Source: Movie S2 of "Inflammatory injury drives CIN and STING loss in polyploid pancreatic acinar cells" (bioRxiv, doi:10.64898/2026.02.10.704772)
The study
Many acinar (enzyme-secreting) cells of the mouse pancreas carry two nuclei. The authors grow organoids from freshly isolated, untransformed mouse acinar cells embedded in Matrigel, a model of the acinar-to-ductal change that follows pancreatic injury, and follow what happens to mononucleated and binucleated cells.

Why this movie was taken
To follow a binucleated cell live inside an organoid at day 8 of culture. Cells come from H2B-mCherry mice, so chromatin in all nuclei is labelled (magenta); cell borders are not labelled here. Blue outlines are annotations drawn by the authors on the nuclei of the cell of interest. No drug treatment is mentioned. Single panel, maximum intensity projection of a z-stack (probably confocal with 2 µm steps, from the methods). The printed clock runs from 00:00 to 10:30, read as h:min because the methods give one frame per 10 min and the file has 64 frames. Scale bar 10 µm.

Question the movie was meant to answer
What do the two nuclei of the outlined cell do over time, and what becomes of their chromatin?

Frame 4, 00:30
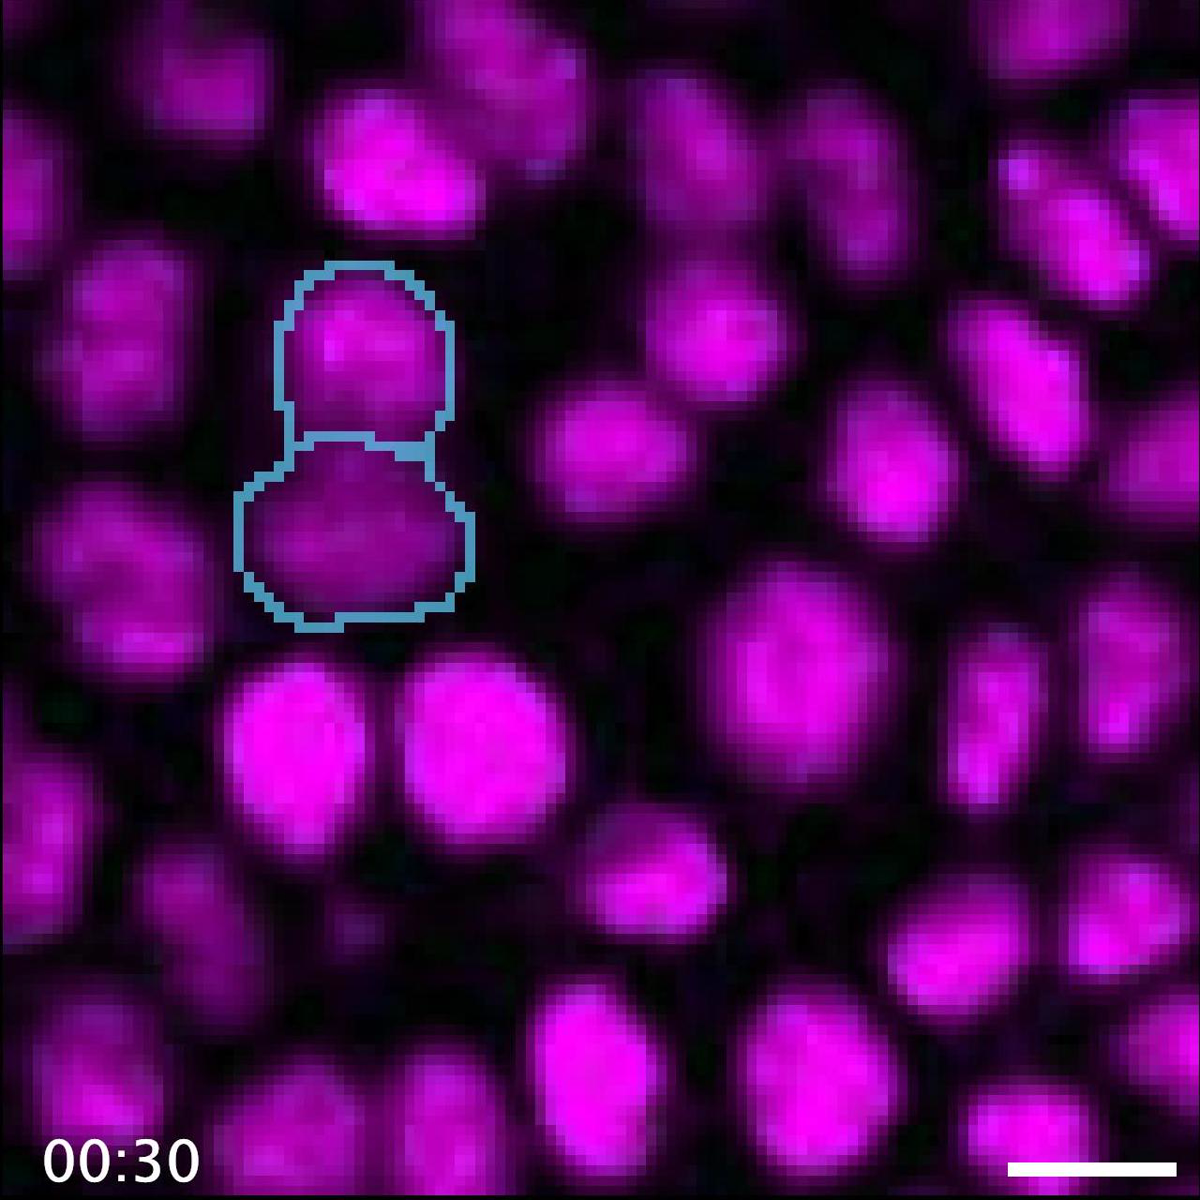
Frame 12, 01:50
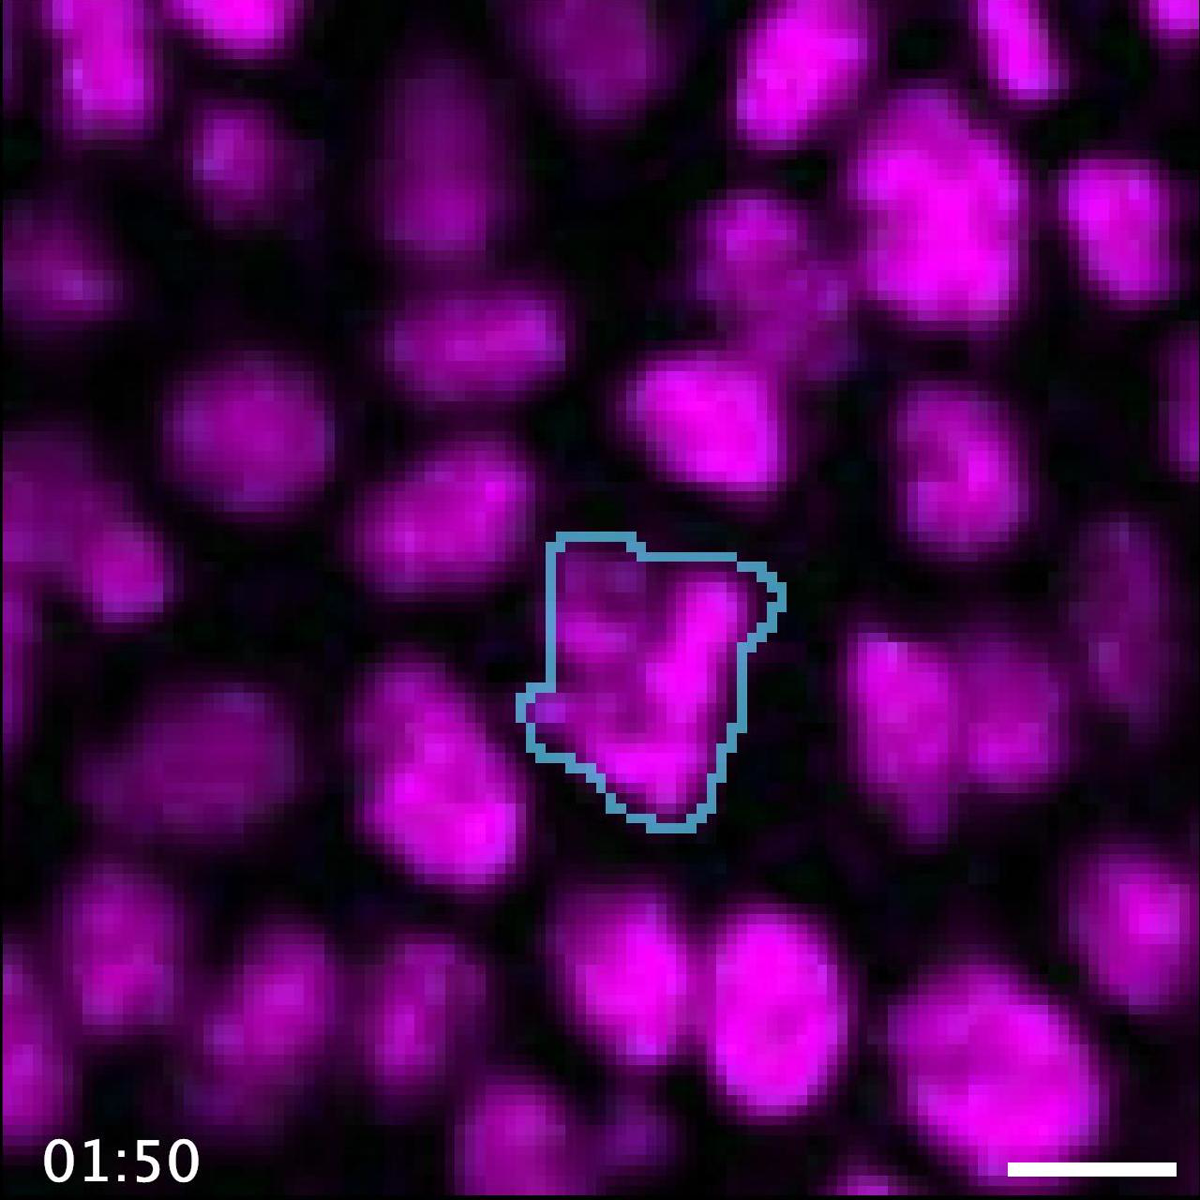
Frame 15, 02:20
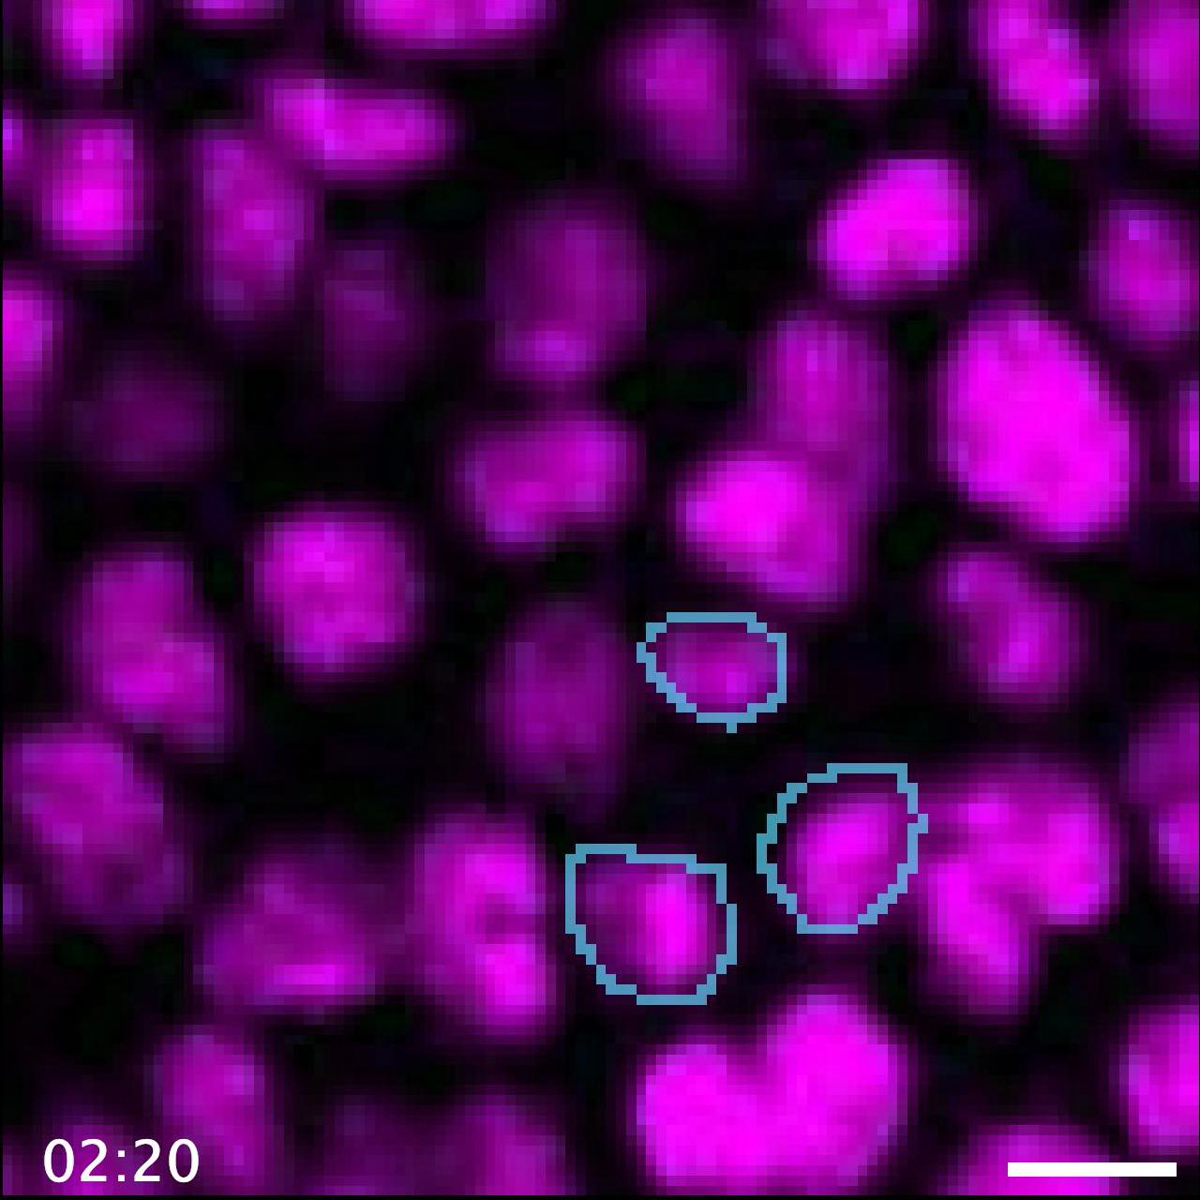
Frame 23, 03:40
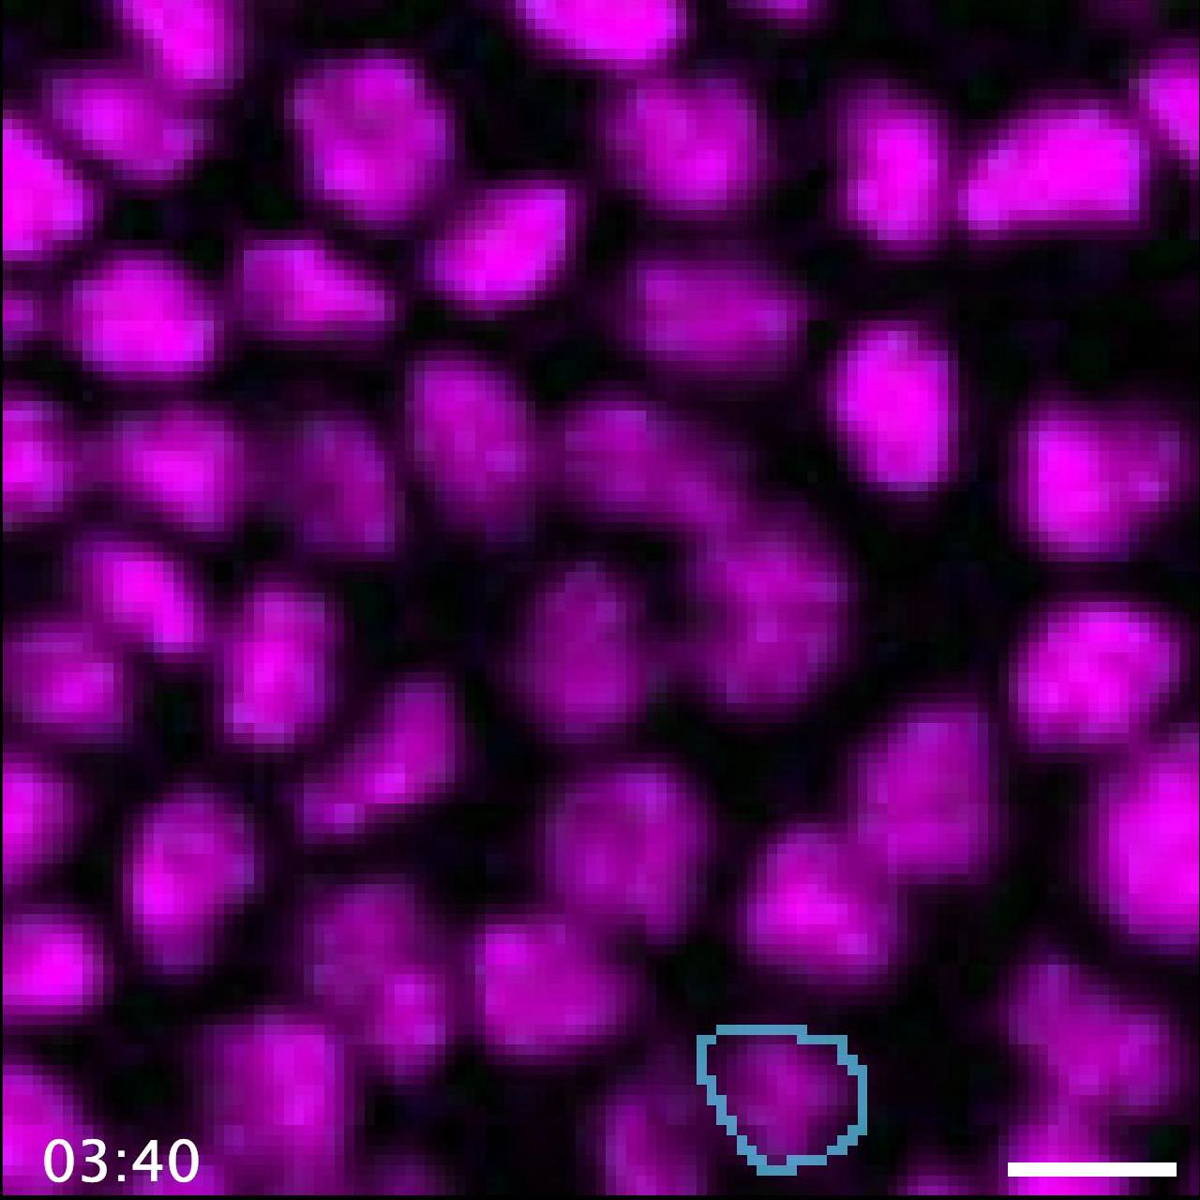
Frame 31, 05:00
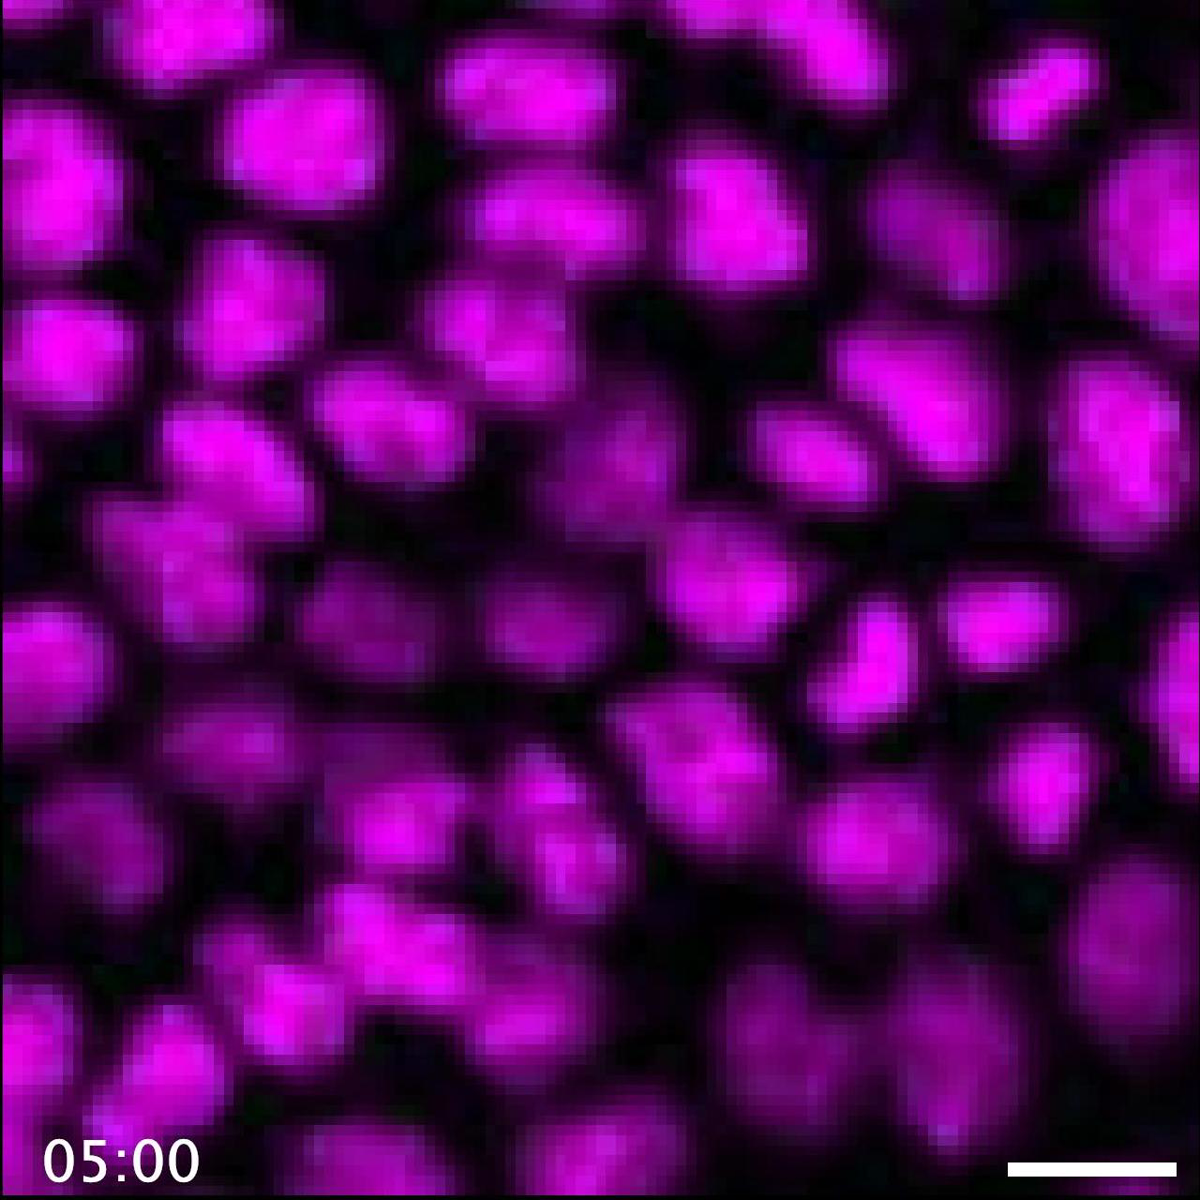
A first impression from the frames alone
Two interphase nuclei pool their chromatin and yield three separate nuclei in one division. Frames: two nuclei condense, form one irregular mass with a dark gap at 01:40 and a bar with dimmer lobes at 01:50. Three compact H2B sets are in a triangle by 02:00, and three rounded nuclei by 03:00. Inference: both genomes met on one tripolar spindle, so the daughters could carry new mixtures of the two parental chromosome sets. Knowledge: binucleated cells often carry extra centrosomes, which can build multipolar spindles. This is probably the movie's intended result, but it is unusual for untransformed epithelium and would be a route to aneuploidy after injury. A hidden fourth set, or two adjacent spindles whose inner sets merged, is not excluded in a projection.

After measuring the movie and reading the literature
Two nuclei pool and divide into three
In one pancreatic cell with two nuclei, both sets of chromosomes gather into one branched figure and split into three unequal nuclei, which is the result the authors made the movie to show.

Many pancreatic acinar cells have two nuclei. When such a cell divides, the nuclei could each build a spindle or could share one. In the one annotated cell here they share. The nuclei stay distinct until 01:20, condense side by side at 01:30, and form one body with a dark gap at 01:40. At 01:50 there is a branched plate, and at 02:00 three compact sets, which are still three rounded nuclei an hour later. The observation is confirmed, in one cell.

What could not be tested comes first. There is no z-stack, so a set hidden above or below another is not excluded. There is no tubulin, membrane or second chromatin colour, so pole number, shared cytoplasm, completed cytokinesis and mixing of the two parental sets are inferences.

Is it one three-way division? In a tripolar spindle the arms of the chromosome plate lie between the poles. Two arms at 01:50 point to about 45 and 280 degrees and a forked third points left. The gaps between the daughters ten minutes later are centred at 46, 286 and 162 degrees. The fork leaves room for a four-pole spindle with two poles clustered. No fourth set appears when the image is brightened, whereas two neighbouring mitoses give four resolved sets. Total signal falls after the split, at worst by about as much as the smallest set, and then mostly recovers. Compact control sets also under-read, so this balance decides nothing.

The three sets are unequal. The top one holds 21-27% of the signal in all seven frames measured and resembles a daughter of an ordinary neighbour. The other two hold 31-45% each and swap order. The paper describes three daughters, 'two of which exhibited reduced DNA content'. The average here is nearer 2:3:3, but a maximum projection does not measure DNA well.

Of five other movies opened, two show multipolar division: S5 (acinar) and S8 (mammary, where two sets later touch again). S1 and S4 show the two-way outcome. S6 was not inspected.

This is the authors' own result. Movie S2 is captioned as a multipolar division, Fig. 2A shows the same sequence in apparently another cell, and Fig. 2B-E quantify it. The nearest earlier work counted chromosomes after a tripolar division of a binucleated bronchial cell: 2:2, 3:4 and 3:2. Hepatocytes and drug-induced binucleated cells do likewise. The finding is real and correctly read in outline, but not new.

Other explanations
1. Tetrapolar spindle with two poles clustered into the lower-left daughter. For: forked left arm in frame 12 and the largest, wedge-shaped set in frame 13. Against: its excess fades by frames 15-19. About 20%; this is a variant within the 85%, since it still gives three nuclei.

2. Two adjacent bipolar spindles whose inner sets merged. For: would give a large third set, about 2:1:1; frame 13 (0.45 : 0.34 : 0.22) is not far from that. Against: all chromatin forms one body with arms between the daughters, and neighbouring mitoses in this movie give four resolved, similar sets. About 6%.

3. A fourth set hidden above or below another. For: only a projection is available, and the frame 14 deficit is about 14 units. Against: no extra object is seen, the deficit shrinks later, and compact control sets under-read too. About 7%, not excluded.

4. Two neighbouring mononucleated cells rather than one binucleated cell. For: no membrane label. Against: synchronous entry and one shared plate. About 2%.

5. Annotation or frame-splice artefact. Against: objects are visible without the outlines and tracked continuously. Under 1%.

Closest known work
NEAREST: PMC5355243 (Zhang 2016; opened): live imaging plus FISH of a binucleated human bronchial cell in tripolar mitosis; chromosome 12:8 counts in the three daughters were 2:2, 3:4 and 3:2. Same event, with unequal inheritance counted directly; differs by asbestos study and cultured human bronchial cells.

PMC7843634 (Matsumoto 2021; opened): polyploid hepatocytes reduce ploidy by multipolar mitosis with three or more daughters, linked to aneuploidy and tumour risk. Same concept in normal tissue; differs in organ, and it states that binucleated hepatocytes typically make four daughters.

PMC3208627 (Yi 2011; opened): live imaging of drug-induced binucleated tetraploid cells, bipolar versus multipolar, depending on p53 and centrosome clustering. Same division; differs by induced binucleation in cell lines and fibroblasts.

PMC9528162 (not opened, abstract): parental genomes can segregate to different blastomeres in multipolar bovine zygotic divisions, so sharing one division need not mean mixing.

LEFT AS NEW: only the cell type (acinar), which is the source paper's own claim. Nothing is new beyond that paper except an uncertain size ratio in one cell.

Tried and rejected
1. A first angular profile of the frame 12 plate (end of) used a broken mask covering only the outline. It was discarded and redone in a check.

2. Predicting daughter sizes from arm sizes was not attempted: the left arm is forked and the projection is not quantitative.

3. Unannotated neighbours at frames 27-30 (right of centre) divide at nearly the same time into four sets. This could be one binucleated cell in a 'double mitosis', which the paper says it did not see in vivo. However, one pair is in anaphase while the next is still a plate, which fits two separate cells better, and there is no membrane label. Used only as a control; it shows that four sets side by side are detectable.

4. Segmentation merged the two nuclei at frame 9, so that frame's a check value was dropped.

5. My first draft said the signal deficit was smaller than the smallest set; at frame 14 it is about equal to it, so signal balance is no longer used as evidence against a fourth set.

